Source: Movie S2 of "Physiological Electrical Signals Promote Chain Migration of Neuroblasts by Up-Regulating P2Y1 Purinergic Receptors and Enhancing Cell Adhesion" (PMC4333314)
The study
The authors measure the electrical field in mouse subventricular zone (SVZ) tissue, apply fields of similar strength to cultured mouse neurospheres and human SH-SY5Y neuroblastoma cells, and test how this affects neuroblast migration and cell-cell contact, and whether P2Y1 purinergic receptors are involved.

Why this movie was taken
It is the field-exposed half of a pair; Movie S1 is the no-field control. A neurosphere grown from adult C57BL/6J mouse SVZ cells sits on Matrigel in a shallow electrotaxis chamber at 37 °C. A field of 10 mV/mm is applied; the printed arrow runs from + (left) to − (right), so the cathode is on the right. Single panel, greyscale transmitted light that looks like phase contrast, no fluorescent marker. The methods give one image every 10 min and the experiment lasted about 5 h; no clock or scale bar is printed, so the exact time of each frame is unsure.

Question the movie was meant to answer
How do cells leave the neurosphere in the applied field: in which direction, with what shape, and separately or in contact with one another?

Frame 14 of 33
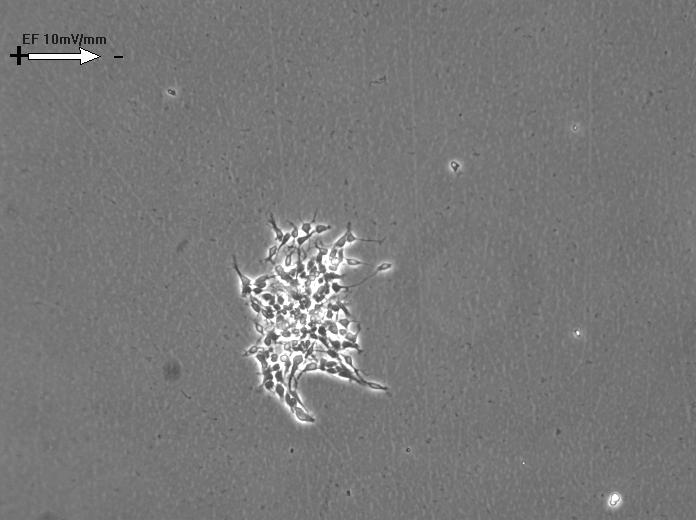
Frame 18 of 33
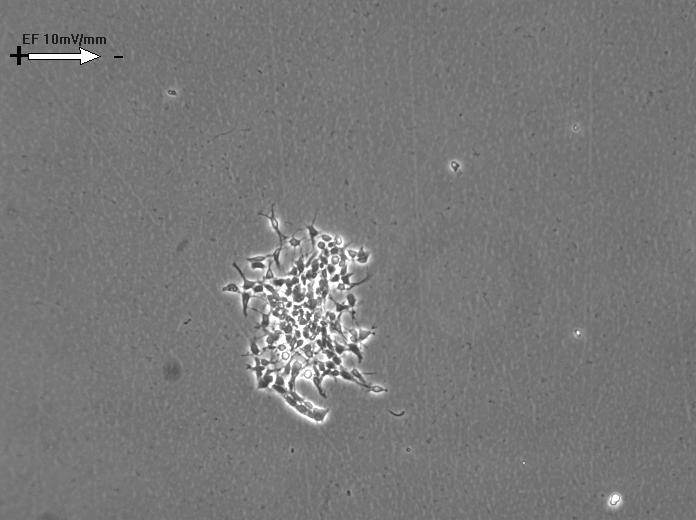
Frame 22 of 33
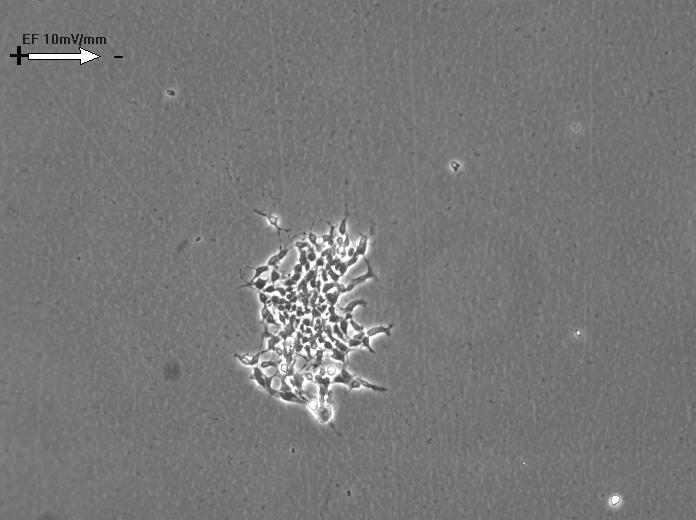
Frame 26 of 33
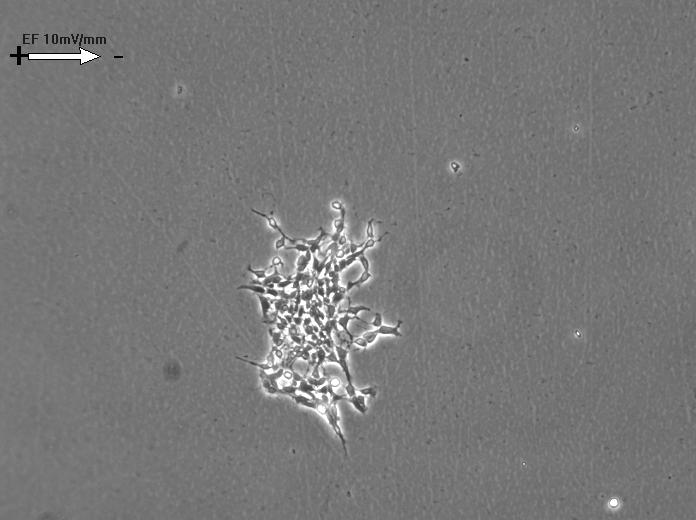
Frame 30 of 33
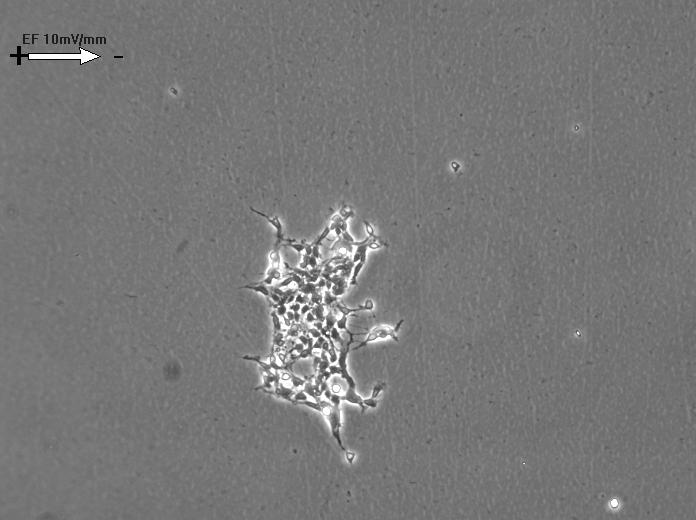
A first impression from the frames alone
The mass may shift toward the cathode by uneven retraction, not uneven advance. Seen: the packed body widens on both flanks until about frames 14-18, then narrows along the field axis. The anodal edge seems to come in roughly twice as far as the cathodal edge (my rough reading of the contact sheets). Both edges end further cathodal than they began, while fixed specks barely move. Inference: the field may decide which side keeps its grip when the mass contracts, so steering would act on de-adhesion more than on protrusion. The notes report anodal withdrawal but not this spread-then-recoil order.

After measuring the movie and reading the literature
Cell cluster shifts mainly by growing toward cathode
In the one normal mouse neurosphere filmed in a weak electric field, the cluster moved toward the negative electrode mostly because it spread further on that side; the opposite rim pulled in later, but that added the smaller part, and a sphere filmed without a field also spread unevenly to the same side of the picture.

The tests this claim most needs cannot be run: there is no second wild-type sphere in the field, no field reversal, and no readout of adhesion or force. One control goes against a simple field story: the no-field sphere S1 also spread rightward, its centroid moving 36 px. The other no-field sphere, S5, spread evenly. What follows describes one sphere; the cause is untested.

After registration I traced both flanks with four masks. Until frame 19 the cluster spread 40 px toward the cathode and 10 px toward the anode. The centroid had then moved 16 px, half of its final 32 px. So half the shift came from uneven advance, before any withdrawal. Over the whole movie the cathodal edge gained 47 px and the anodal edge yielded 8 px from its start. The title's 'not uneven advance' is wrong for this sphere.

A second phase is real. The anodal edge came in 18 px, mostly in frames 20-23, with tissue flow near 2 px per frame. It was strongest in the upper rows, where a star-shaped cell group was pulled in, but by the end every row bin had moved in. In a sector test, three of three anodal sectors withdrew 20-31 px and no cathodal sector lost more than 10; the northern sector, across the field, also lost about 20. After frame 19 the rear therefore supplied most of the movement, which favours the reader. Against the reader, the cathodal envelope never came in, the stripped cathodal core receded only late and then more than the anodal rim, and envelope area did not fall.

The same one-sided loss appears in the knockdown sphere in the field, S6 (anodal 16-21 px, cathodal 0-2), though cells detach there. Before break-up, S1 shows no such sidedness. Two field spheres against one without field is suggestive only.

The paper reports cathodal tracks and chains, with no edge traces. Fig. 2a shows mainly cathodal outgrowth, Fig. 5d a cell still reaching anodally at 5 h, and Fig. 4b cells out on several sides. Unequal frontiers and inward trailing frontiers of aggregates in fields are published for brain tumour cells, and edge differences for epithelial sheets.

Best reading: ordinary collective migration, front first, with later rear withdrawal. Field-steered de-adhesion is an inference. What remains is a front-then-rear order in one sphere, of modest interest.

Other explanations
1. The reader's idea, field-controlled de-adhesion during contraction as the main cause: about 8%. For: anodal sectors withdraw and cathodal ones barely do in 2 of 2 field spheres, not in 1 of 1 no-field sphere before break-up. Against: half the shift comes earlier, envelope area does not fall, the cathodal core recedes late, and N withdraws as far as SW or NW in S2. Adhesion was not measured.
2. Chance asymmetry of spreading, not caused by the field in this sphere: about 15%. For: S1 drifts right by 36 px with no field. Against: S5 is even and the paper's tracks differ between conditions.
3. Chance collapse of one anodal cell group as the whole late phase: about 15% for that phase only. For: a star-shaped group is pulled in at frames 19-22 and N also collapses. Against: all row bins and all three anodal sectors come in by the end.
4. Drift, focus or threshold artefact: under 3% for the main trends (four masks agree); the size of the narrowing depends on the mask.
5. Fluid flow in the chamber: not excluded, but specks stay fixed to about 3 px.

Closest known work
Nearest opened: PMC6441013 (passages by word search): glioblastoma and medulloblastoma aggregates in Matrigel in DC fields, with four frontiers measured. Same: U87 bias came from the cathodal frontier, the anodal one was not significantly different, and the bulk shifted leaving trailing processes or immobile cells; DAOY aggregates moved anodally with inward movement of the trailing frontier (-35 against +11 um). Differs: tumour cells, 100-250 V/m, endpoint measures. Left as new: only the frame-by-frame order, front first and rear later, in one neuroblast sphere at 10 mV/mm.
PMC10925272 (opened): epithelial sheets whose leading, trailing and bulk velocities differ as outward spreading competes with the field; recoil there follows field-off.
PMC3166127 (opened): cathodal migration of adult subependymal precursors from neurospheres; the passages found contain no sphere-edge analysis.
PMC12955868 (abstract only, not opened): field-induced tension asymmetry at edges of breast cancer cells.

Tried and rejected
My first draft called the withdrawal local and said nothing repeated in S6; the sector test corrected both. The first draft also missed S1's rightward spread. A dark-pixel mask failed. The first control mask included specks and gave false edge jumps; replaced in a check. Sector losses in S1 after frame 25 (up to 98 px) were rejected as recoil because the sphere has fallen into separate cells. Some radius-6 and radius-18 row bins were empty and their averages were not used. S5 frame 1 was left out because its contrast differs.

